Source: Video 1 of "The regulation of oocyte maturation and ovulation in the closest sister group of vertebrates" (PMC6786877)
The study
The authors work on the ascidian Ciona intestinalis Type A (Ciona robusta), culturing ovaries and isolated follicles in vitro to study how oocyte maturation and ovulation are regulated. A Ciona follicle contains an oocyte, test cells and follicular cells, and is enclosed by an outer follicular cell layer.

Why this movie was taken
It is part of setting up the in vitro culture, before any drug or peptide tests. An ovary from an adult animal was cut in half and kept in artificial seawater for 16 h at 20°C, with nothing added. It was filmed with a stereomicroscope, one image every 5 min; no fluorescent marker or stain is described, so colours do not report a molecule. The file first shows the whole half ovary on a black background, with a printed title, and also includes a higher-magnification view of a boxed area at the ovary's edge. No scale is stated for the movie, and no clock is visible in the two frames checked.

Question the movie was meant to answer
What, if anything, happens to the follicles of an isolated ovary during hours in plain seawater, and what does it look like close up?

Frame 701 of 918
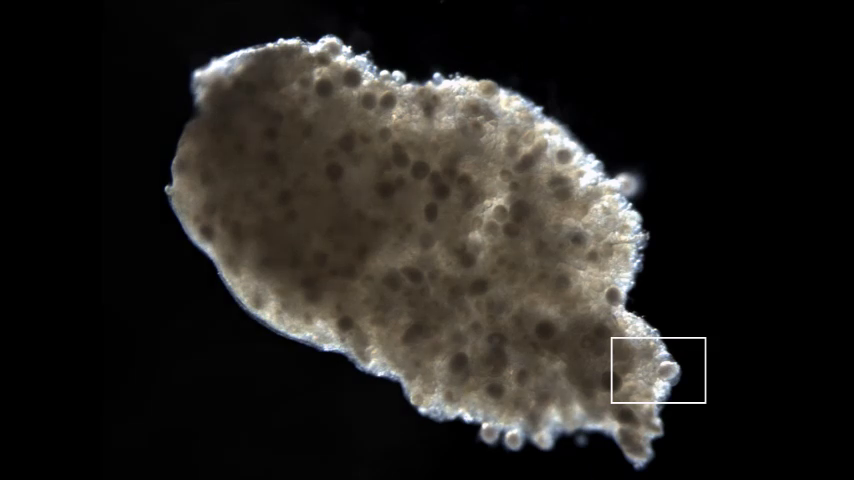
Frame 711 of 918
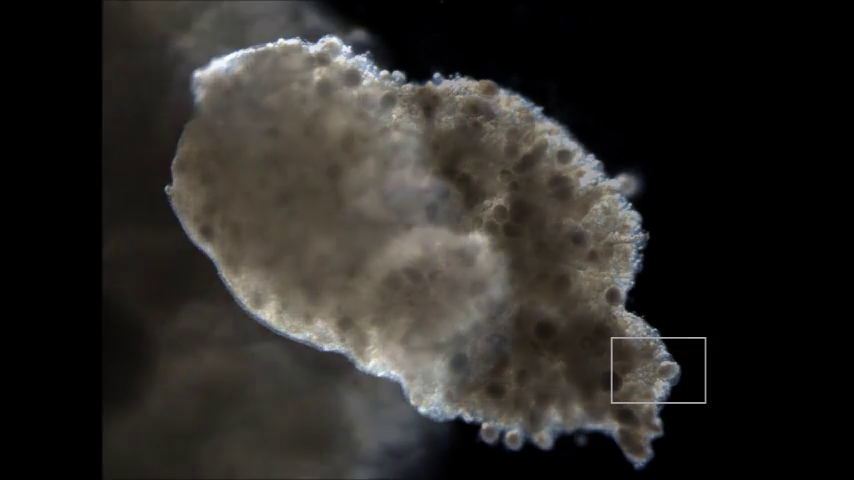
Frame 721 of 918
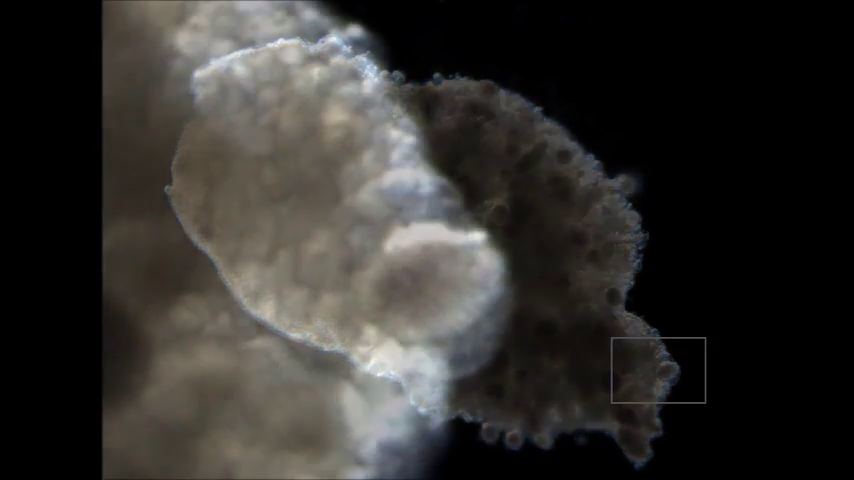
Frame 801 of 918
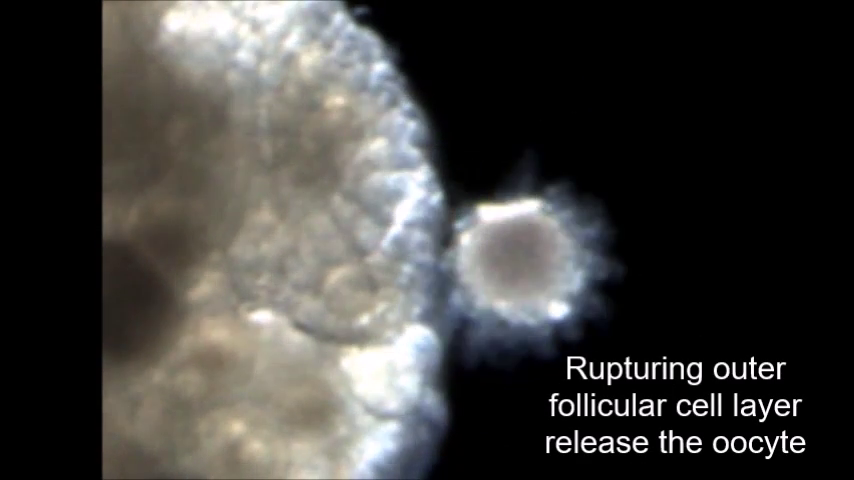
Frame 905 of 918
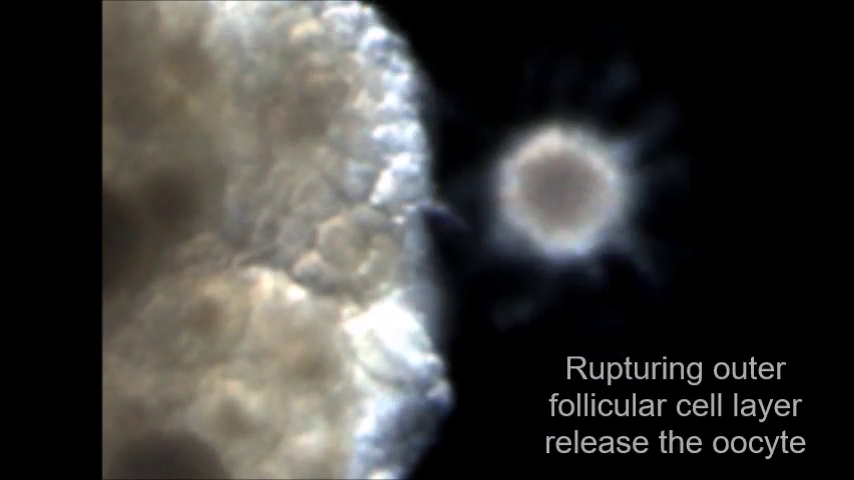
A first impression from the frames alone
A wide, lopsided translucent space or layer surrounds the egg before it escapes. Seen: before release the egg sits off-centre in a smooth, dim envelope. At frame 733 the dim zone bulges mainly from the lower side. By 759 it also wraps the outer face as a broad crescent, and at 786, with the egg outside, diffuse material remains beyond its coat. Established: the outer follicular layer encloses the egg, test cells and inner follicular cells. Inference: the outer layer may lift off before it ruptures, through fluid build-up or because the inner follicular cells start extending beneath it. Either could make the inner coat or fluid part of the force that opens the follicle, rather than only squeezing by the outer layer. Turning of the follicle or a fold of slack layer could look the same.

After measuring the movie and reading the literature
Clear rim around the egg is follicle cells
The dim, lopsided rim around one sea-squirt egg before it leaves the ovary looks like the ordinary layer of clear follicle cells, which all five isolated follicles filmed in the same study have from the first frame, rather than a new space opening before the egg escapes.

The decisive test is missing: Video 1 has no dye, tracer or optical section, so what fills its rim is inferred. One measurement also goes against my reading: in 1 of 3 ovulating isolated follicles the rim widens before opening.

A Ciona egg sits inside a coat with test cells, clear inner follicular cells and a thin outer layer (established; Fig 7). The reader saw a dim, lopsided zone before release and proposed that the outer layer lifts off through fluid or extending inner cells, helping the follicle open.

The zone is real in the one close-up follicle, from 733 to 781. Its reported spread is not. Between 733 and 775 the gap is constant on 1 of 4 rays (31 to 31 px) and narrower on 3 of 4 (43 to 22, 34 to 19, 13 to 9 px), with small temporary rises at 739-751. The rim leaves with the egg at 785 and then splays into projections.

The other movies show what such a rim is. It is there at the first frame in 5 of 5 isolated follicles, 2 of which never ovulate. A space made by ovulation should not be. Widening gives a mixed answer. Rim width holds at 27-29 px in Video 2 and falls from 38 to 32 px in the Video 4 control. In the CiVP-treated follicle it grows from 25 to 35 px, more than its non-ovulating control (23 to 27 px); the U0126 follicle, also not ovulating, grows from 30 to 36 px. Widening is therefore neither needed for ovulation nor limited to it here, though some swelling in the CiVP follicle remains possible. In 3 of 3 ovulating isolated follicles cells fan out only after a hole shows.

The source paper prints this follicle in Fig 1B and draws follicular cells filling the rim in Fig 1C. The nearest outside result describes Ciona inner follicular cells as vacuolated fingers about 80 um high (PMC2625397). I put ordinary follicular cells around an off-centre egg at about 80%. Whether those cells press outwards is untested.

One leftover: in 2 of 3 ovulating isolated follicles the egg flattens on one side and its corner lies near the later opening. Video 2 does not show it clearly beforehand. Two cases in one image plane are a lead only.

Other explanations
1) Fluid space under a lifted outer layer, about 6%: for, smooth look at 733-745 and the CiVP follicle's wider rim; against, narrowing on 3 of 4 Video 1 rays, no widening in 2 of 3 ovulating isolated follicles, granular content. Thin fluid films are below resolution. 2) Inner cells swelling or elongating before rupture and helping to open the layer, about 10%: for, the same CiVP widening, and cells spring out as soon as a hole exists; against, widening also in 2 of 2 non-ovulating follicles and absent in 2 of 3 ovulating ones. No force test exists. 3) Neighbouring structure, fold, rotation or one-sided light as the whole cause, about 4%: for, tissue on one side and a fixed bright cap; against, the rim leaves with the egg. It may still contribute to the lopsidedness. Noise is unlikely: the zone persists over about 80 min.

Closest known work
Nearest: PMC6786877 (source, opened): same rim drawn as follicular cells; it does not measure rim width or egg position. PMC2625397 (opened, passages): Ciona inner follicular cells form large vacuolated finger-like structures about 80 um high on collected eggs, enough to explain a thick clear rim; about apoptosis, not ovulation. PMC8149874 (opened, passages): cionin induces Ciona ovulation via inner follicular cells and MMP; no rim mechanics in passages read. PMC11567896 (opened, passages): mouse follicles expand with fluid to about 145% volume, contract, then rupture at the thinnest wall; similar idea to the reader's, different animal, and expansion of that size not seen here. PMC8936170 (opened, passages): review of the peptide model. PMC8135067: opened, none of the searched words found. What is left as new is only the one-sided egg flattening in 2 follicles; no paper found on it in 7 searches, which cover open titles and abstracts only.

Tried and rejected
Egg centroid offset: 0.04-0.13 R in most frames of the four follicles, no rise before ovulation, so it does not support increasing eccentricity; glare at the top biases it. First angular gap profile failed for Video 2 and its frame 1 (text and debris selected); rerun used from frame 235. U0126 egg area in a check was unstable; a check's radial egg radius is steadier. Opening detector in Video 3 locked on attached debris at 290 degrees, so the opening was read by eye. A check output was cut off in Video 4 and replaced by a check. Duplicates and cross-fade were found by frame differences. My first report overstated that no ovulating follicle widened; a check narrowed this.

